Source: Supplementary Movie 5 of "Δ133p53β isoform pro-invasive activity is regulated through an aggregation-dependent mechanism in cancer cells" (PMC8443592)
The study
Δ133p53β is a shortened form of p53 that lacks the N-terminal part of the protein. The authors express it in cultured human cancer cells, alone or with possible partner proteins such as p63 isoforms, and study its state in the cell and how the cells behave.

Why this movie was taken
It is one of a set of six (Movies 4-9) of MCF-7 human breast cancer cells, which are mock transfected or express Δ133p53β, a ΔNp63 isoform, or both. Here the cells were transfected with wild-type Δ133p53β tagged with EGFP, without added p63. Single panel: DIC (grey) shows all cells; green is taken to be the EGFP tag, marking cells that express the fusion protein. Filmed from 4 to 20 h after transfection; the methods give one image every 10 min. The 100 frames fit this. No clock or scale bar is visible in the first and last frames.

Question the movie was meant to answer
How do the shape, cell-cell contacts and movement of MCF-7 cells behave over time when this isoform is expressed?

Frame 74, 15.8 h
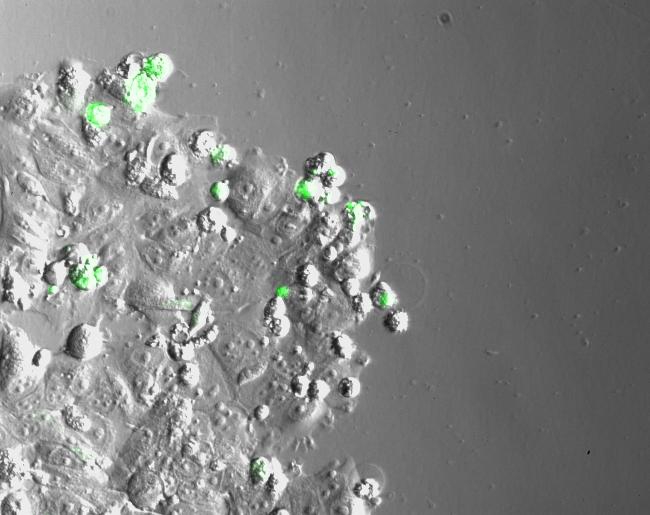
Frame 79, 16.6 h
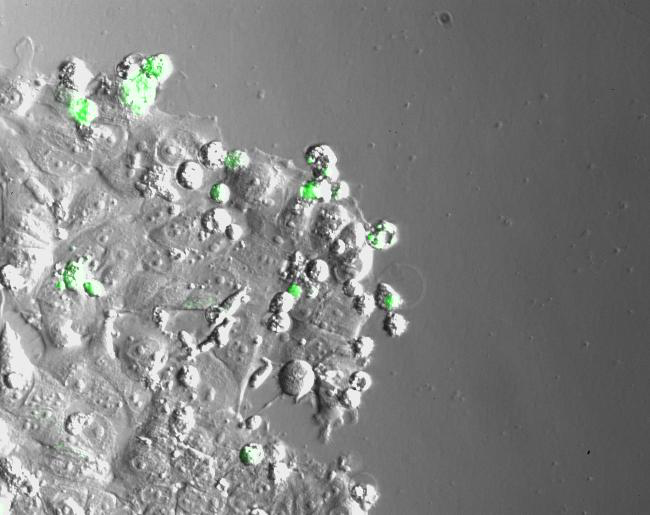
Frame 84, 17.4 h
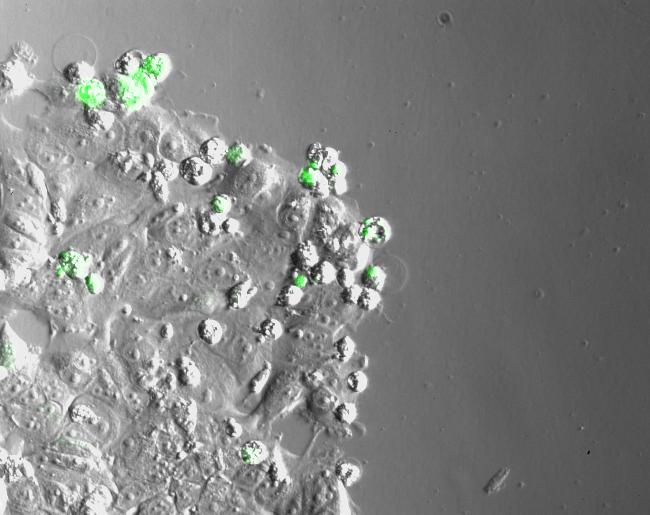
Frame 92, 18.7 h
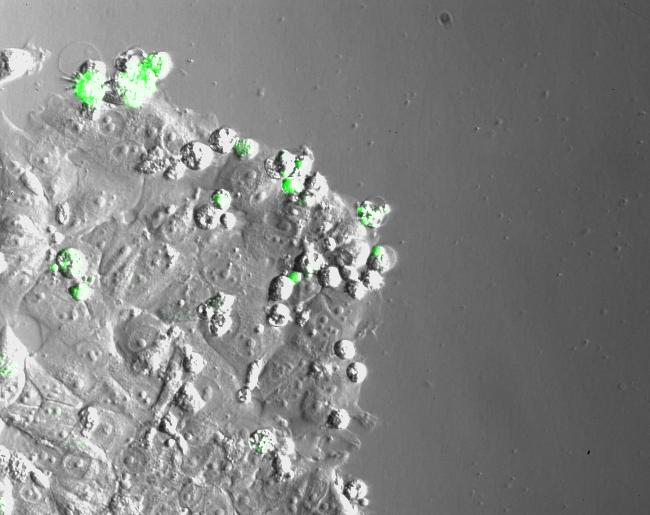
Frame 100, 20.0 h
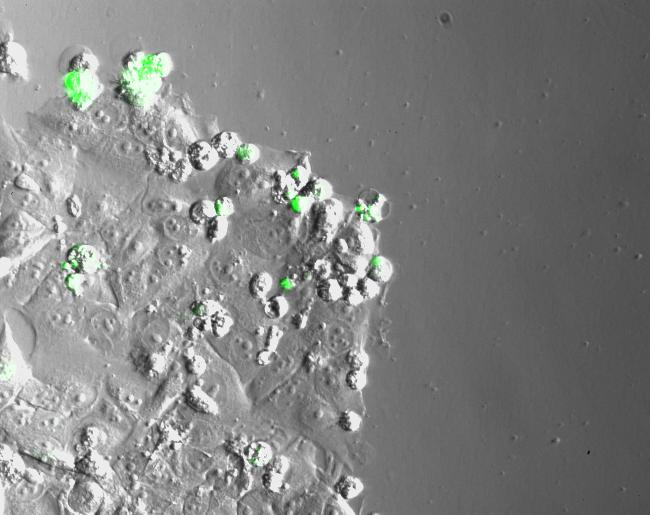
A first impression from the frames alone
Large clear bubbles persist on dying clusters, yet the Δ133p53β-EGFP label does not appear to fill them. Frames: from about 15.3 h a very large, thin-walled, nearly transparent bubble sits on the outer-rim cluster and is still traceable around 18 h. A second appears at the tip from about 17.4 h. Label stays confined to compact patches in the cell bodies. The rim ball also shows label crowded beside a clear compartment at 19.8-20.0 h. Established knowledge: a freely soluble protein would normally enter a bleb that is continuous with cytosol. Inference: the bubbles may act as an accidental solubility test, with the fusion protein held in nuclei, aggregates or cross-linked remnants. Alternatively the bubble belongs to an unlabelled neighbour, is sealed off, has leaked, or is too dilute to pass the display threshold. The persistence also favours slow ballooning over ordinary apoptotic blebbing.

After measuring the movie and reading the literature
Clear bubble beside a labelled dying cell
In one movie, two large clear bubbles swell from dying breast cancer cells and then shrink with no visible green p53-isoform label inside; only one of them touches a labelled cell body whose ownership of the bubble is uncertain, so the video cannot show whether the protein is insoluble.

What could not be tested comes first: no viability dye, raw green channel, EGFP-only MCF-7 movie or membrane marker exists here, so solubility cannot be judged.

What is seen is sound. Two large, thin-walled clear bubbles appear in Movie 5, and 2 of 2 show no visible green. The rim bubble emerges at about 15.2 h beside a compact green patch, reaches about 47 px, and collapses against the cell by about 19.5-20 h (trend). The tip bubble appears at 17.4 h and by eye also shrinks. 'Persist' thus means hours of slow deflation.

Only 1 of the 2 could bear on the label. The tip bubble touches an unlabelled body. The rim bubble's interior green is zero in 9 of 10 frames measured, against a median of 42-76 in the neighbouring patch. Yet at frames 69-70 the green ball looks separate from the body carrying the bubble, although earlier one rounded body there had green around its rim.

The simplest account is late lytic ballooning. The body had rounded by 8 h and its label had become compact by 12 h, and the bubble interior is almost flat in DIC, suggesting watery contents. Lysis itself is inferred. The patch shows no step loss at bubble onset, though it falls by about a quarter later. Some label therefore stays put, through aggregation, nuclear retention or cross-linking; these cannot be separated. Background green is exactly zero, so faint label may have been cut.

One comparison speaks both ways. In Movie 8, with ΔNp63α, one pale bubble rises from brightly labelled cells at frames 83-84 and holds 13-23 units of green, against a cell median of 37-46. Label can evidently appear in such a bubble, which weakens the watery-bubble account and fits the paper's FRAP result in H1299 cells. But it is 1 against 1, with a lower display floor, coarse colour blocks and glow from neighbours, another stage of death, and unseen ΔNp63α. No label-free clear bubble on a labelled cell was found in 0 of 5 other movies; only two of those carry EGFP, frames were sampled by eye, and my detector failed.

The paper's text, Figs 5 and 6, and keyword passages of its supplements do not mention the bubbles. Ballooning in secondary necrosis is known, though that paper's DFNA5 route is unlikely in caspase-3-deficient MCF-7. I commit to: bubbles and visible absence of label confirmed, meaning undecided, a new case of a known kind.

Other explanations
Overlapping, not summing to 100%.
(a) Bubble made by an unlabelled partner: about 30% for the rim bubble, about 85% for the tip bubble. For: at frames 69-70 the green ball looks separate from the granular body carrying the bubble. Against, rim only: at frames 25-28 one rounded body there had green around its rim, though it could be a pair or cell-in-cell.
(b) Label aggregated or held in the corpse and excluded (first reader's idea): about 20% as a contributor. For: compact patch, no step loss at onset, Movie 8 bubble filled where ΔNp63α was co-transfected. Against: 1 bubble against 1; different stage of death (the Movie 8 bubble came from cells still spread and bright); nuclear retention or cross-linking would look the same; ΔNp63α in that cell is unseen; patch green later falls by about a quarter (bleaching, movement, focus or leakage).
(c) Label present but under the display floor: about 25%. For: Movie 8 has a lower floor (exact-zero pixels 68-69% at frames 50 and 90, against 94-95% in Movie 5), so its detectable bubble is not a matched control. Against: a fill at the Movie 8 bubble-to-cell ratio (about 0.3-0.6) would be far above zero if the floors were alike.
(d) Sealed bubble: about 10%, untestable here.
(e) Bubble is an imaging artefact: <2%; it moves with its cluster for about 25 frames.
Weakness of the Movie 8 comparison: chroma is stored in coarse blocks (a check picture), and some green may spread or glow from the adjoining bright cells; at frames 96-98 the disc is no longer distinct.

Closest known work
Nearest opened: PMC5216131 (passages): ballooning of the membrane with LDH release during secondary necrosis, via caspase-3 cleavage of DFNA5. Same: kind of morphology. Differs: 293T cells and macrophages; its MCF-7 extracts, caspase-3-deficient, did not process DFNA5, so that route is unlikely here.
PMC8443592 (source, opened): slow FRAP of the aggregated fusion, restored by ΔNp63α, with EGFP alone as control. Differs: H1299, no bubbles.
PMC5752838 (opened in passages): review of secondary necrosis and membrane pores.
PMC10657445 (opened, my words matched nothing relevant; abstract): NINJ1-driven permeabilization.
PMC7474079 (abstract only): soluble GFP lost when cell integrity is broken.
Left as new: only the chance description of one label-free bubble beside a labelled body in Movie 5 and one label-filled bubble in Movie 8. Four literature searches found no use of death bubbles as a solubility readout for a p53 isoform.

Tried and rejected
Circle fitting locked on to bright cell edges; rejected. Ring detector over all movies failed to rank the known bubbles first, so its negatives are not used. Outside-in fit: noisy, used only for the downward trend of the rim bubble; for the tip it gave 40-64 px without a clear trend, so tip shrinkage rests on the eye. First centres for the tip interior gave SD 13-15, because the disc overlapped the wall or cell, so I give no flatness value for the tip. The tip bubble as a test of label: rejected, unlabelled body. The shaded ball at frame 68 as a label-free cytosolic bleb: dropped, one frame and parent unclear (green mean 0.3). A claim that compression always removes bubble green: not supported by Movie 8, but floors differ.

